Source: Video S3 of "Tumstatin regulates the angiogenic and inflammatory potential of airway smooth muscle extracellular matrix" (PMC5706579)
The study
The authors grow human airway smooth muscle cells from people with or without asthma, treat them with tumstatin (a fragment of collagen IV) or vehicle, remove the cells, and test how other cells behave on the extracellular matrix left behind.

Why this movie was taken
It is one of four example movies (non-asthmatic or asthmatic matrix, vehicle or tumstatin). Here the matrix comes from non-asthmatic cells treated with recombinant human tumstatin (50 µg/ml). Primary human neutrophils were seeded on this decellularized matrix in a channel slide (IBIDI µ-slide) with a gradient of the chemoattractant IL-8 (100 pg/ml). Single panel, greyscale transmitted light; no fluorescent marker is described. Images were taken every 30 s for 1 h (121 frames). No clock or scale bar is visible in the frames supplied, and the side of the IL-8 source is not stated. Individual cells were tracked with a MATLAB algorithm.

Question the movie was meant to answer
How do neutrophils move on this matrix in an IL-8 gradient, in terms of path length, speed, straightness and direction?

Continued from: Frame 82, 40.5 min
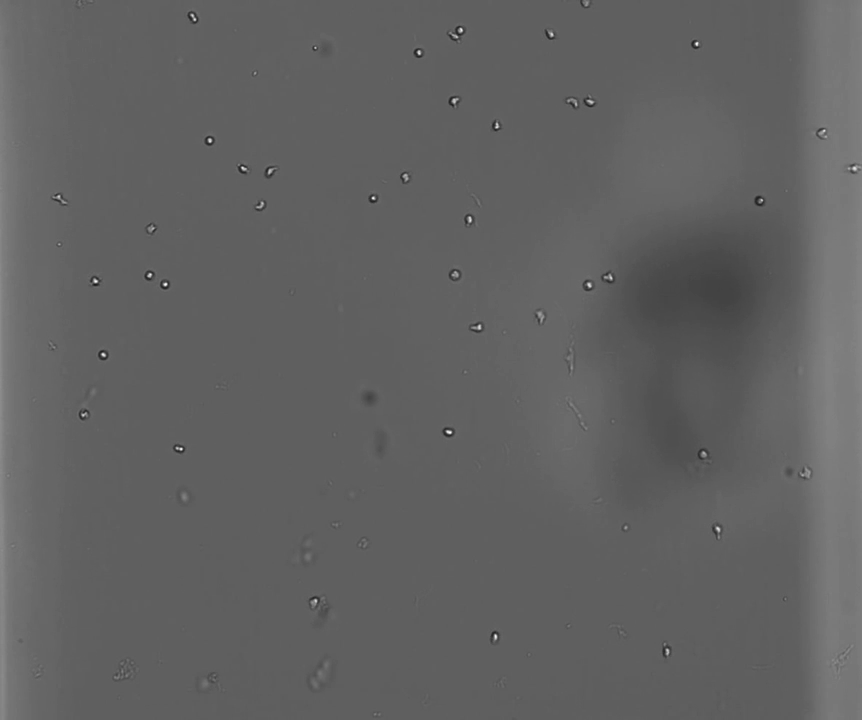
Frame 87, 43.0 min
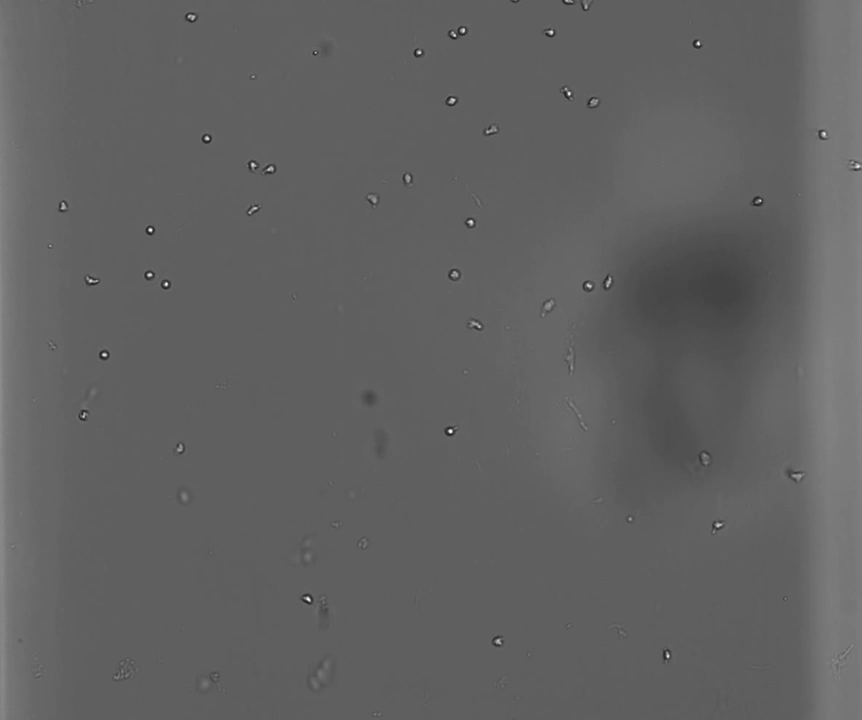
The neutrophils continue to change polarity more than position: most gain less than half a cell diameter in 2.5 minutes, and the farthest only about one. One of these forks, straightens into a rod by 41.5 minutes, turns lobed again, then elongates along nearly the same axis. Losing a front therefore does not always erase direction; residual polarity or a matrix cue could restore it.

In one pair, a cell stretches toward its neighbour at 42 minutes and then compacts, nearly halving the gap, while another close pair separates. Beside a stationary round cell, a neighbour compacts, forks and lengthens along the channel with little net travel.

A previously round, compact neutrophil becomes broader and fainter from 42 minutes and remains so, probably by spreading as adhesion grows; a second looks similar at 43 minutes. Crosswise shifts are evenly split, so IL-8 guidance remains unsupported. The majority toward one channel end seen at 40.5 minutes also fades.

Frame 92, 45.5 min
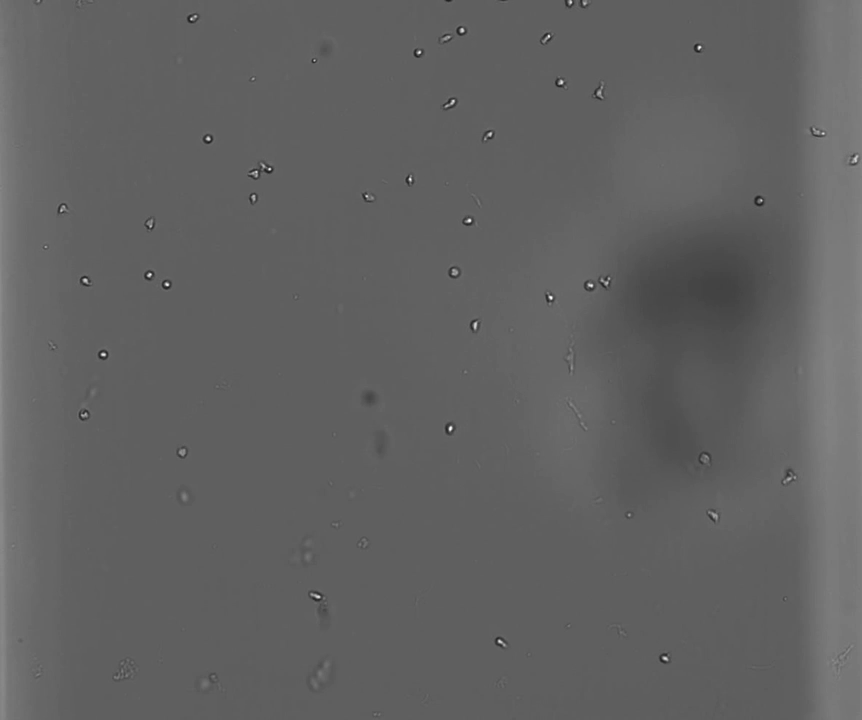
The neutrophils are still spending motility on repolarising, and few move beyond about one cell diameter in 2.5 minutes. The spread look noted at 43 minutes does not last: two broad, faint cells draw into narrower, more compact forms, one while shifting nearly a diameter, probably as myosin II contraction overcomes adhesion.

Beside a stationary round cell, the restless neighbour changes from a rod to three lobes by 44.5 minutes with almost no net shift, again as if actin fronts compete. Two other round neutrophils leave that state, elongating around 45 minutes, while several more stay round and fixed.

In a loose trio, two cells extend tips toward each other, touch by 43.5 minutes and stay in contact or nearly so to 45.5, and the third turns and advances about a diameter toward them. Local signalling or chance could explain this.

Small crosswise shifts now favour one channel edge, but the largest clear one goes the other way. Clear shifts along the channel mostly point to one end, the reverse of the majority at 35 and 40.5 minutes. Earlier biases faded, so none of this is evidence of IL-8 guidance.

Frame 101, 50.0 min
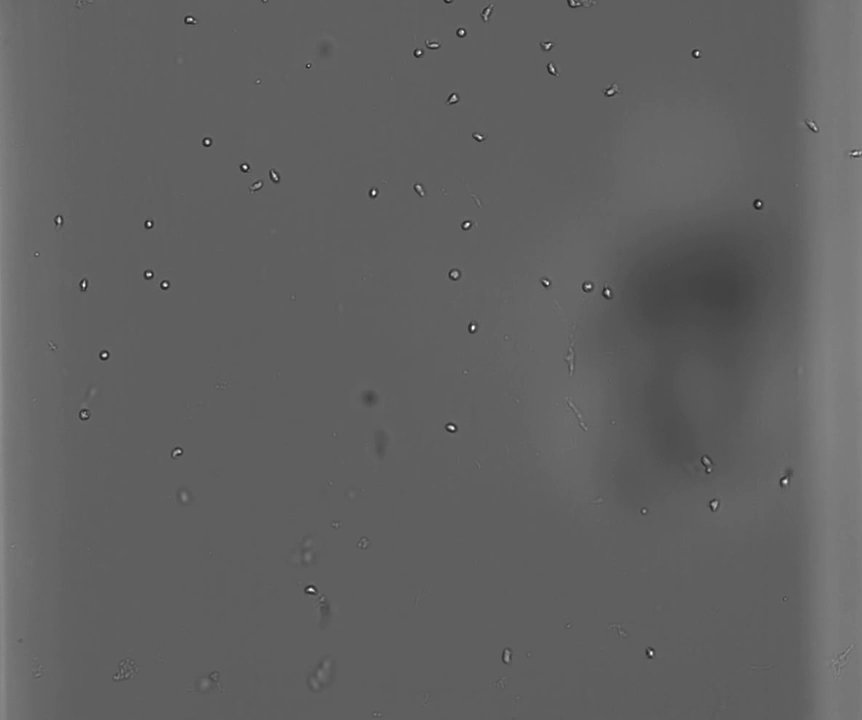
The neutrophils continue to repolarise often and travel little: the farthest move only about one and a half cell diameters in 4.5 minutes, and many round cells stay fixed.

Roundness again proves reversible in some. One isolated round cell elongates across the channel at 48–48.5 minutes but is round again by 50, as if its actin front formed without stabilising. Another elongates by 48 minutes and is still extended, with two lobes, at 50. Near one channel edge, a neutrophil spreads broad and faint at 47 minutes, then narrows into a rod, probably as contraction overcomes adhesion.

The two touching trio cells part by 46–46.5 minutes as the third, itself broad and faint until 47.5, moves close; it is compact by 48.5. Any local attraction was brief. The restless neighbour of the stationary round cell keeps reshaping but now slips almost a diameter along the channel.

Among clear crosswise shifts, somewhat more favour one edge, but the sample is small. Movement along the channel is mixed and specks disagree in direction, leaving IL-8 guidance and uniform flow both unsupported.

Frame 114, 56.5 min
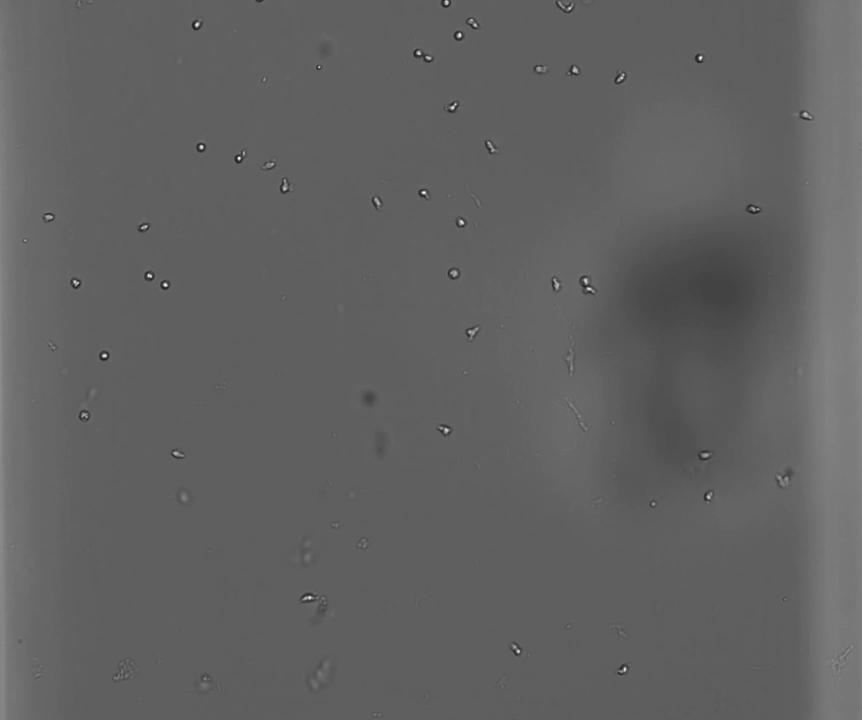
A few neutrophils now hold one front long enough to cover ground, but they share no clear direction. The steadiest moves obliquely toward one channel edge and gains ground in every sampled interval, ending about three cell diameters away in 6.5 minutes. Two neighbours that come close at 52 minutes then diverge by about two diameters each, one along the channel and one across it. Clear crosswise shifts favour one edge by about ten cells to six, a lean too small to separate from chance, so IL-8 guidance remains unsupported.

A long-stationary round neutrophil stretches along the channel by 52 minutes, then lies across it by 55.5, with hardly any net travel. It can assemble and redirect an actin front, so its limit is probably traction or front stability rather than activation.

Elsewhere, a neighbour reaches another round cell by 53 minutes and remains touching it, while the round cell shifts about half a diameter. A second pair also comes into contact. Adhesion, local signalling or chance could explain both. Several other round cells never move.

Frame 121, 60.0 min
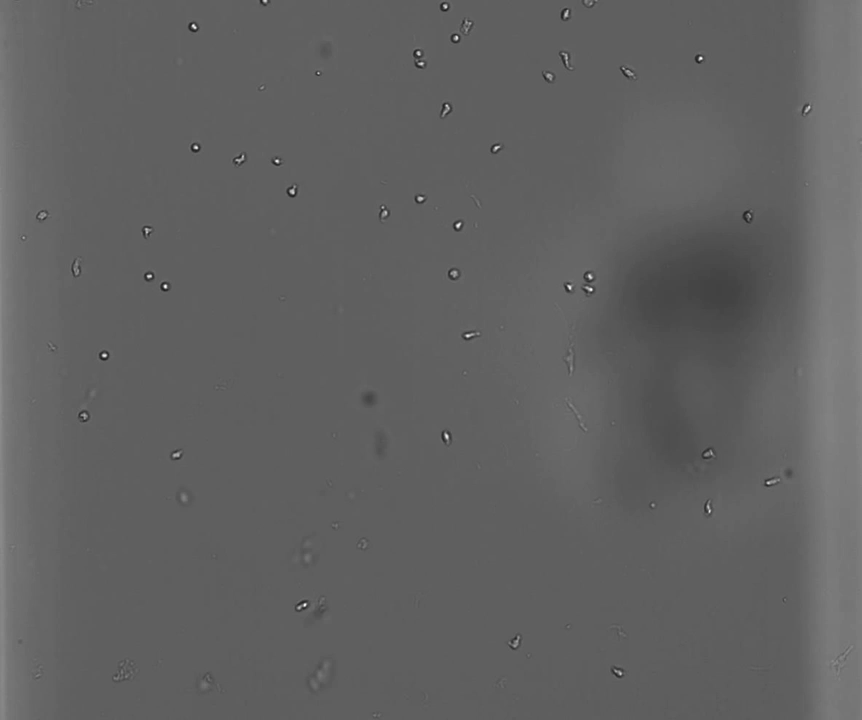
The neutrophils end the hour still active but inefficient travellers: most move less than one cell diameter in 3.5 minutes, and the farthest, now stretched along the channel, about one and a half. Near one edge, a pale, multi-lobed cell compacts by 57.5 minutes, then extends into a rod and shifts about a diameter away from that edge. The order suggests contraction clears competing protrusions before a single actin front forms.

One touching pair separates slightly. A third cell points a rod at it, compacts by 58 minutes and stays close, so attraction or chance remains possible.

Crosswise shifts are nearly even. About twice as many cells move toward one channel end as the other, but earlier biases of this kind faded. By eye, the hour therefore shows frequent repolarisation, low persistence and no lasting guidance by IL-8; tracking could reveal a weaker bias. Only the companion movies can show whether the tumstatin-conditioned matrix causes this.

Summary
Neutrophils crawl when one actin-rich front outlasts its rivals, adhesion turns protrusion into traction and myosin II retracts the rear. On this matrix the cycle started often but rarely persisted. Round and slightly elongated cells were polarising by 2.5 minutes and making brief runs by 4, then repeatedly rounded, branched or changed axis. Contacts were mostly reversible: a touching row of three formed by 17 minutes and broke up by 21. Cells that spread broad and faint (24–25, 29–34 and 42–47.5 minutes) soon compacted again. Longer runs appeared at 35–40.5 and 50–56.5 minutes, up to about three diameters. Several round cells stayed almost fixed.

Most traceable cells finished nearer the same channel edge, but nearly all of that average shift, about one diameter, accrued in the first 26 minutes. Round cells shared it about as much as polarised ones until roughly 20 minutes, and loose specks drifted along the channel with the cells for the first 13, so part of the early movement was probably passive. Afterwards the mean crosswise shift was close to zero and movement along the channel leaned the other way. One isolated cell ended about ten diameters away.

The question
Largely answered for this field. Over the hour a typical neutrophil covers a path of about nine diameters, including some measurement jitter, but ends only about three away, so straightness is low, near one third. The best traveller averages perhaps 2 µm per minute net if a cell is 10–14 µm wide. Seventeen cells end clearly nearer one edge and seven nearer the other; from 26 minutes it is sixteen to nine. Weak IL-8 chemotaxis is possible but not shown: the source side is unknown, the early shift is partly drift, and in this kind of slide a tracer gradient is still shallow an hour after filling (PMC3118187). In the three companion examples, typical paths are 15–18 diameters and net shifts 5–11, and the mean movement continues toward the same side of the frame through the hour. If the slides were mounted alike, that hints at the IL-8 side and makes this field the slowest and least directed of the four. One movie per condition cannot show that tumstatin is the cause, and the asthmatic tumstatin example moves about as far as the non-asthmatic vehicle one.

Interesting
1. Two neighbouring round neutrophils shift together by two and a half to three diameters until about 21–26 minutes, then stay almost fixed to 60. The early along-channel drift of specks, which later loses its common direction, suggests loosely attached cells that were carried, then either gained firm adhesion or lost the drift; loss of viability is also possible. The arrest is clear, the cause uncertain. Gentle flow, a viability dye and β2-integrin blockade would test it.

2. Fronts form and redirect within 30 seconds to two minutes, yet many cells gain little ground. Poor traction or an unstable front may limit travel more than activation does. I am confident of the pattern, but less so of the mechanism. F-actin imaging, traction measurements and an IL-8 dose series, including none, could separate these.

3. A restless neutrophil stays near the same round cell throughout, touches it from 53 minutes, and by 60 minutes three cells lie together there. Local leukotriene B4 or matrix cues could retain them, though chance is plausible with one site. Compare encounter durations with simulated tracks, then block the BLT1 receptor.

